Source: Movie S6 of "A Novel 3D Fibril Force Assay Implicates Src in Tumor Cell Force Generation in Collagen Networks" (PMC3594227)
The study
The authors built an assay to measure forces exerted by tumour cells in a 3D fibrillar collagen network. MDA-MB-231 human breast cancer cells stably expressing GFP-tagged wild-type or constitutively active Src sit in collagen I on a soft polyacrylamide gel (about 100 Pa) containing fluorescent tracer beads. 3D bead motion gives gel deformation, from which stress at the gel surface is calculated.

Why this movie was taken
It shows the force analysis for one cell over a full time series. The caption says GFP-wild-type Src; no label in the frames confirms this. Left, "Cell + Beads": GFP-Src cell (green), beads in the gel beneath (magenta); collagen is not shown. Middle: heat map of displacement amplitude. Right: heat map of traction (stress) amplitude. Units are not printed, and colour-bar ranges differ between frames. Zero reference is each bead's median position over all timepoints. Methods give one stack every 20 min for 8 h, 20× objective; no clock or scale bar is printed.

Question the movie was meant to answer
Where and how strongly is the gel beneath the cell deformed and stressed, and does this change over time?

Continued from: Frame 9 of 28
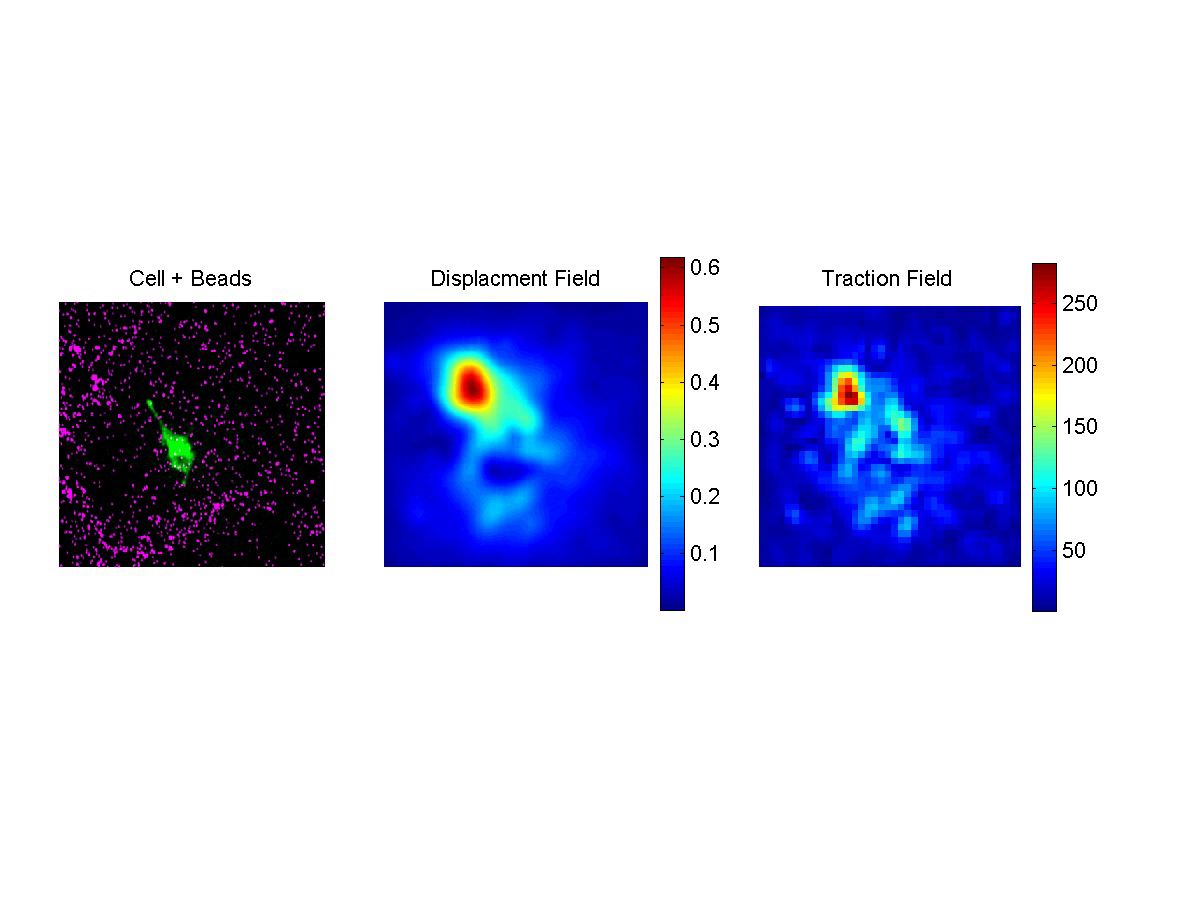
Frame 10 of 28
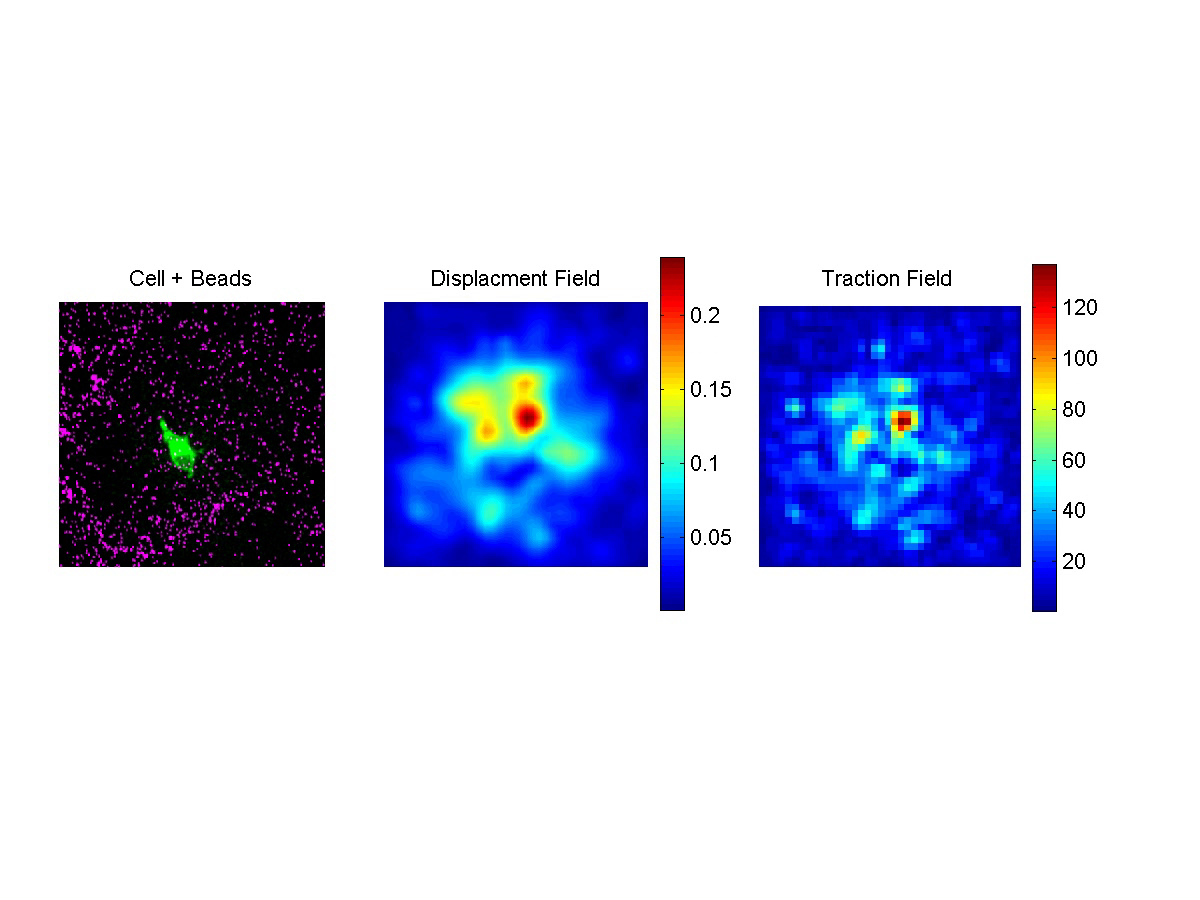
The cell withdraws its thin process to a short stub, and this time the gel loses load almost everywhere. At the former tip, displacement falls from about 0.6 to 0.15 and stress from 280 to roughly 60, as expected if the slipping grip suspected earlier has now let go. Behind the body, displacement also halves, from about 0.2 to 0.1, which fits the loss of one anchor lowering tension across the whole cell.

The strongest remaining focus, off the body's flank (about 0.24 and 135), is not a new grip: this gel was already displaced by about as much and now stands out because the tip has unloaded. A weaker focus lies near the stub.

Earlier retractions moved load while peak stress held, so that pattern is not general. A quiet map alone could mean a steady pull at its usual level, but in the companion recording most beads around the cell, over 80%, now sit slightly outward of their median positions. The gel has therefore sprung back on most sides, and the cell is probably pulling less than usual rather than holding steady tension, even though its body stays elongated.

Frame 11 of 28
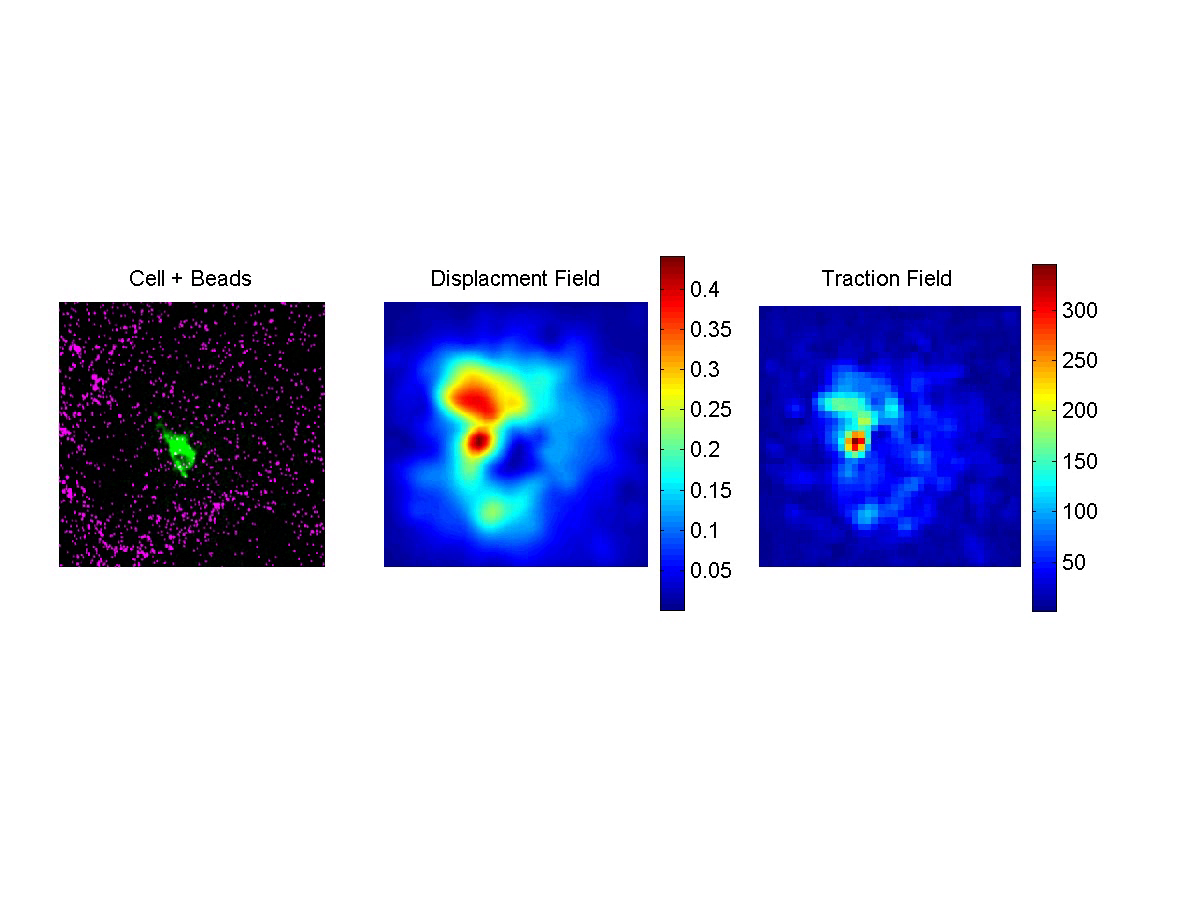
The cell pulls its stub almost fully into a more compact body, yet the gel in front of it becomes loaded again. A tight new focus appears just off the body's leading corner, beside the weak stub focus of the last frame, and peak displacement rises from about 0.24 to 0.44 as stress climbs from 135 to 345. Actomyosin has probably engaged a new or reinforced attachment close to the body. Displacement also roughly doubles behind the body, to about 0.22, while the flank focus fades. Strengthening at both ends favours renewed long-axis contraction, so the slackening in the last frame was brief.

Around the former tip, the gel rises from about 0.15 to 0.38 with only moderate stress, beyond the faint remnant of the process. In the companion recording most beads there have moved back from outward to slightly inward of their median. Recoil after release would have carried them the other way, so collagen is probably relaying the nearby pull.

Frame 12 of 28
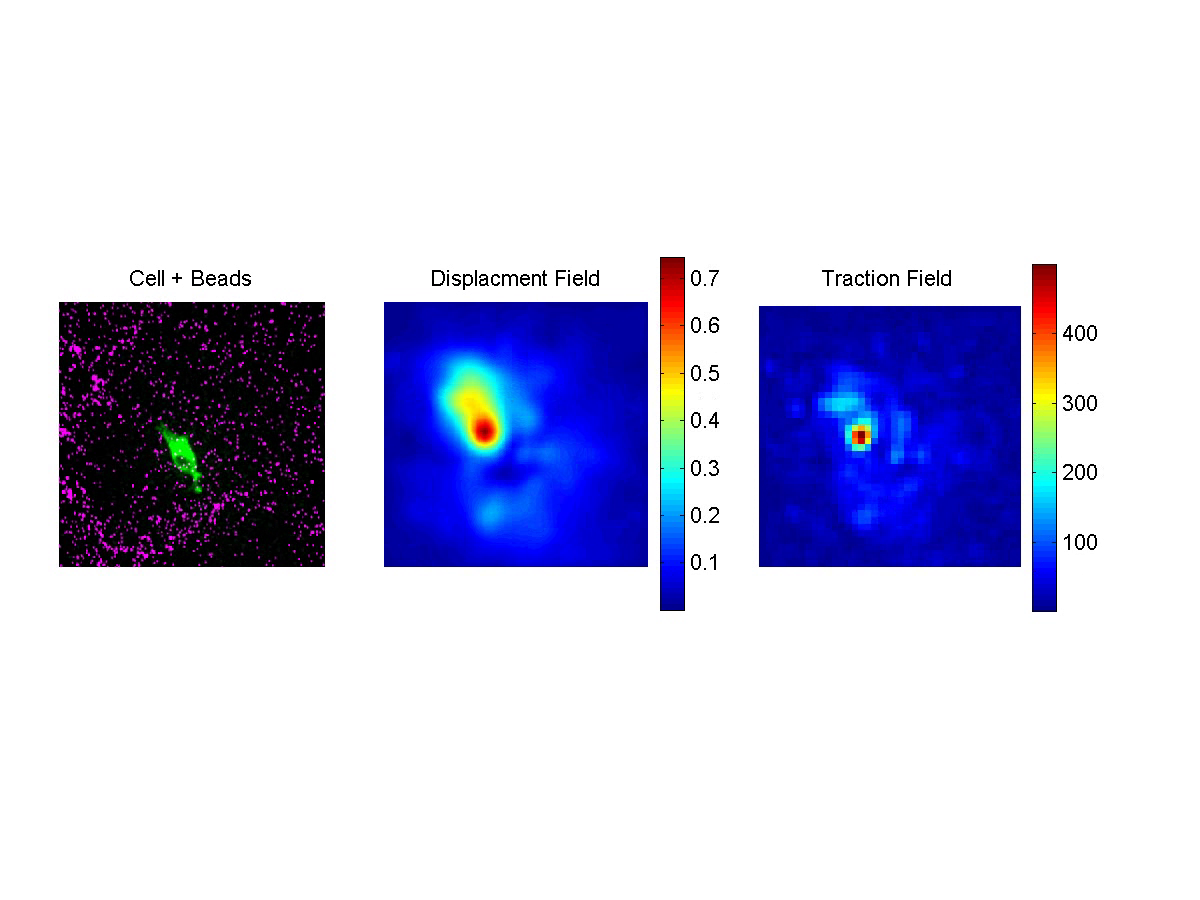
The cell reinforces the grip it made just off its leading corner and regains a more spindle-like shape, narrowing in front and sending a thin process out behind. Peak displacement climbs from about 0.44 to 0.74 and stress from 345 to nearly 500, in a patch that stays tight and now lies beside the pointed leading tip. This fits an attachment strengthening as actomyosin pulls on it, as cells are known to do elsewhere by stretching talin and recruiting vinculin [PMC7305319], though more fibres could also have been recruited.

Displacement now trails continuously from this focus out to the former tip (about 0.45), where stress holds near 170 and beads sit farther inward than before. A relayed pull is therefore better supported than recoil.

The gel behind stays near 0.2, and the new process carries little load. In the side view of a companion recording this process climbs away from the gel into the collagen, so it may be gripping fibres whose pull the gel barely registers. The two-ended strengthening inferred last time has not continued at the gel surface; counterforce is probably spread, partly along a weak band of stress beside the body.

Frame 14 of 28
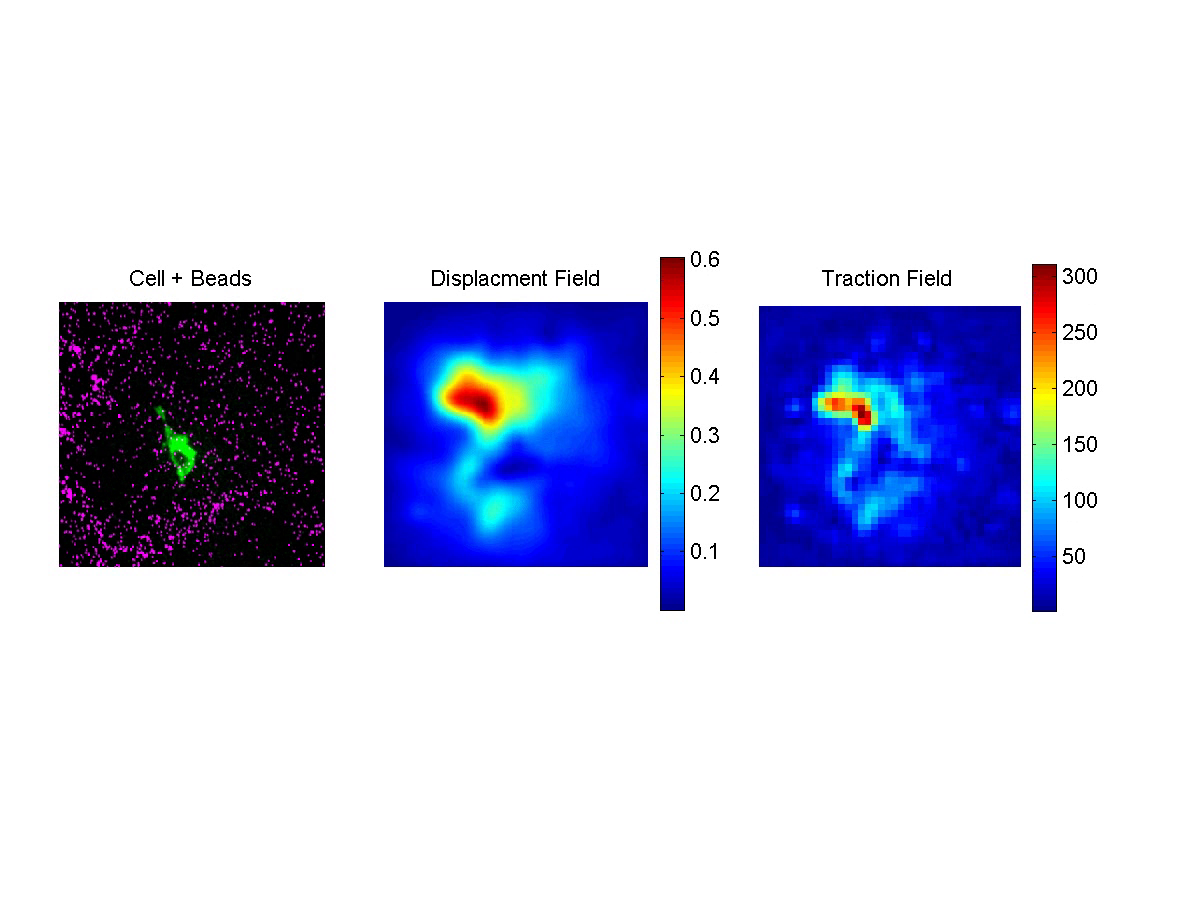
The cell withdraws its rear process and extends a thin one in front, while its main grip spreads outward from a single tight focus. The strongest stress follows the advancing tip, but its peak falls from nearly 500 to about 435, then 310. Gel just beyond the tip first eases slightly, then rises to nearly 0.6 in displacement and roughly 250 in stress once the process reaches it. Peak displacement drops less, from about 0.74 to 0.6. Actomyosin tension is therefore probably being shared among more adhesions or collagen fibres as the attachment reinforced earlier loosens. A weaker peak need not mean a weaker cell.

Gel behind the body rises to about 0.3 as the rear process withdraws, then eases to near 0.24. Beads there move toward the cell at that peak in the companion recording, so the cell is pulling on this gel as it shortens rather than letting it recoil. Weak stress of roughly 100 now nearly encircles a quieter zone at the body, supporting distributed counterforce, although the lower colour scale exaggerates the ring.

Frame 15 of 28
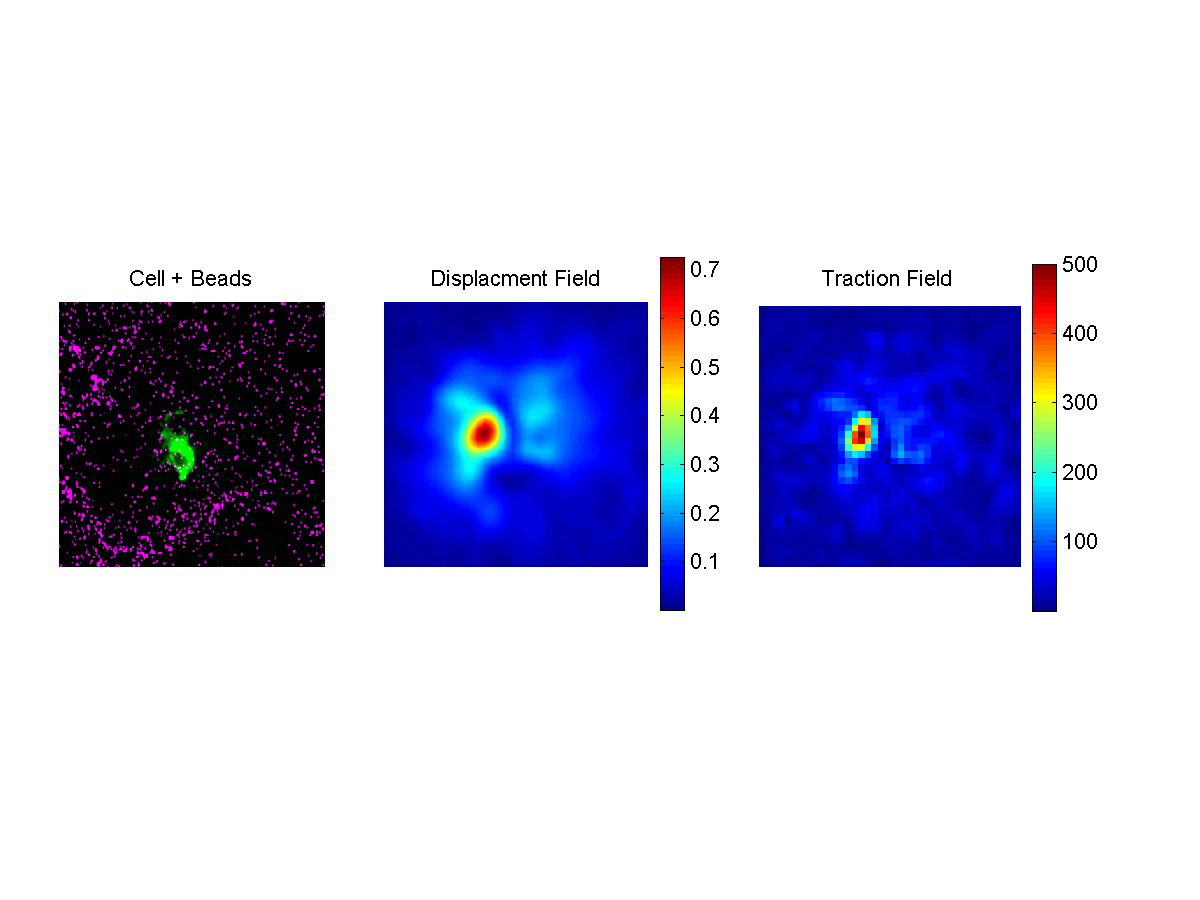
The cell replaces its thin front process with a short, broad, ragged front, and its spread-out load gathers into one tight focus beside that front, closer to the body. Peak displacement rises from about 0.6 to 0.72 and peak stress from 310 to 500, while gel beyond the former tip falls from nearly 0.6 to about 0.25 in displacement and to roughly 100 in stress. Beads beyond the former tip now sit outward of their median in the companion recording, so the distant attachments have probably released, leaving actomyosin to pull through a few strong ones near the body. This supports the view that the earlier weaker peak reflected load sharing rather than a weak cell.

Behind the body, displacement halves from about 0.24 to 0.12, and most beads there also lie outward, so the rear pull has probably eased as well. Gel off the flank across from the focus rises to about 0.22 with a modest stress patch, but its beads show no clear inward motion. Opposition across the cell is therefore possible but not shown, and the counterforce to this single grip remains unaccounted for.

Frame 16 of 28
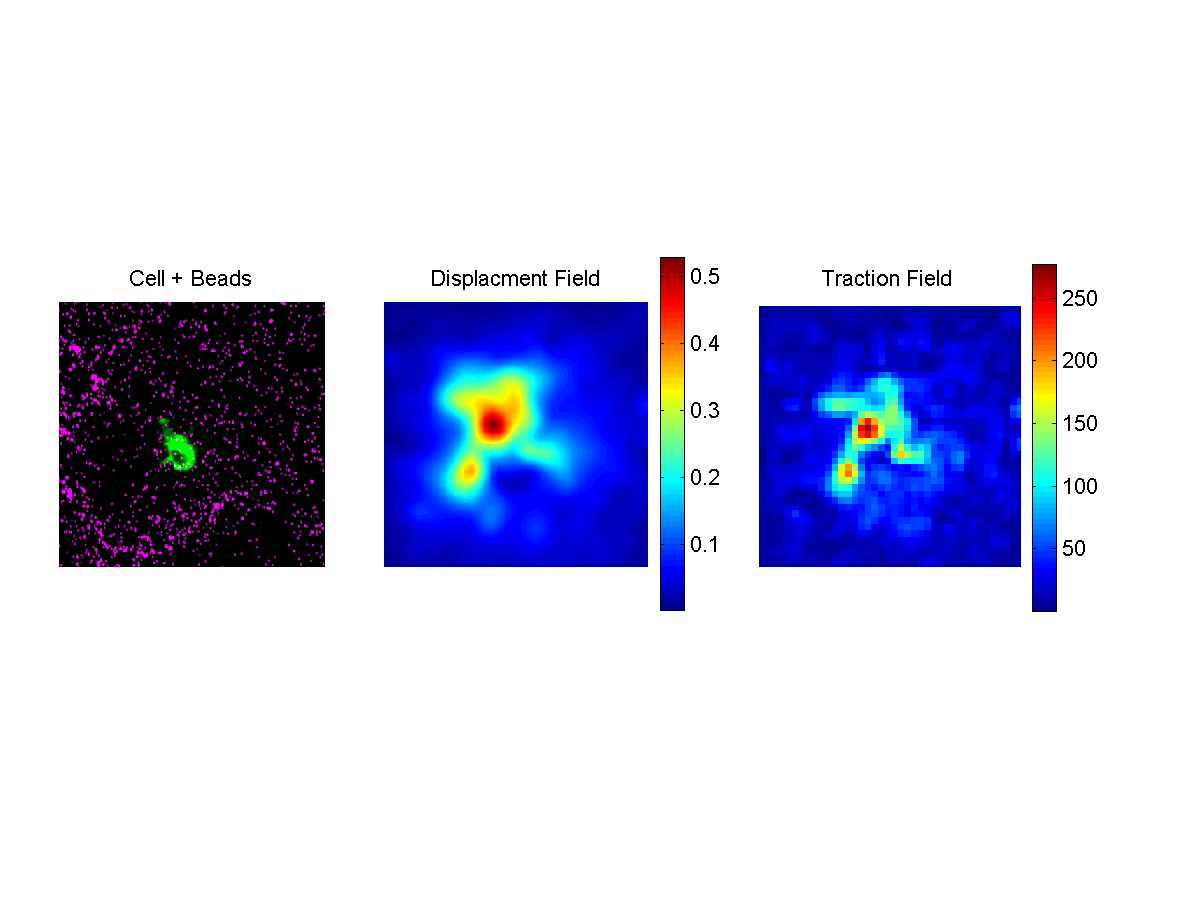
The cell rounds its body, narrows its broad front into a short, thin process and puts out a second short process on the near flank, while its single strong grip gives way to a branched load with several foci. Peak displacement falls from about 0.72 to 0.53 and peak stress from 500 to 275, with the main focus shifting slightly to lie at the new front process. Meanwhile, stress rises from roughly 130 to 210 at a separate site just beyond the flank process and more modestly, to about 180, beside the opposite flank. Gel ahead of the front process also becomes more displaced, to about 0.3.

The dominant attachment has probably slipped or partly released, leaving actomyosin tension spread over several adhesions or collagen fibres, one of them at the flank process. In the companion recording most beads at the flank site shift toward the cell, so this gain is a new pull and not simple relaxation or recoil. The low-displacement seam ahead of the body has filled in, and contraction against multiple sites now fits better than opposition across the cell.

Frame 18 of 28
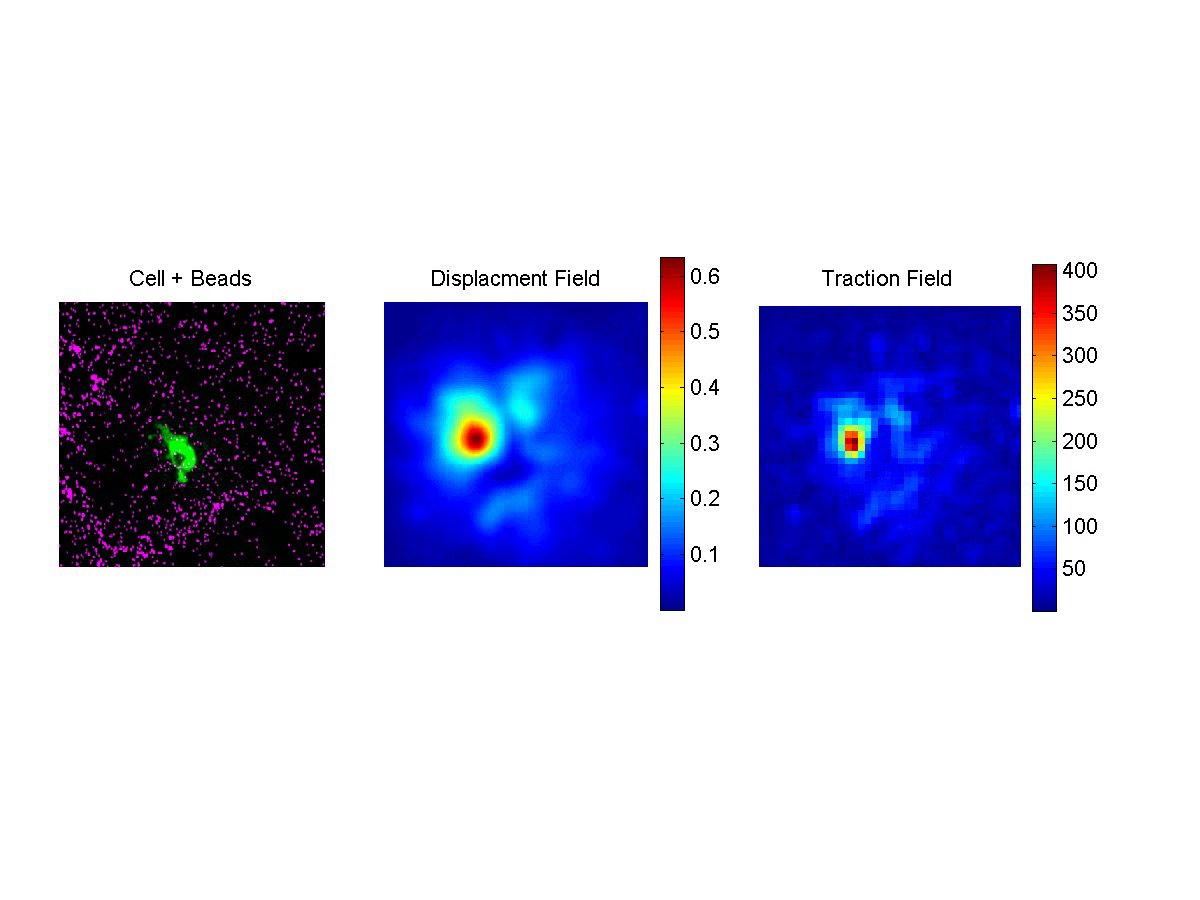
The cell lets its branched load spread and weaken, then rebuilds one dominant grip as it re-elongates. At first, with the body still rounded, peak displacement falls from about 0.53 to 0.4 and peak stress from 275 to 220. The separate flank focus fades while weak stress spreads around to the rear. Then the front process broadens, a short stub emerges behind, and a tight focus forms just beside the front, slightly toward the flank from the former main site. Displacement there reaches about 0.63 and stress just over 400.

Actomyosin tension has probably been gathered back onto a few strong adhesions or collagen fibres, much as in the earlier switch from shared to focused load. The first step fits partial slipping or easing contraction, although gel crossing its median position would look similar. The new rear stub brings little extra load: displacement there stays near 0.17 and stress below about 100. The counterforce therefore again seems spread out or hidden by the reference, and elongation alone does not restore a balanced dipole.

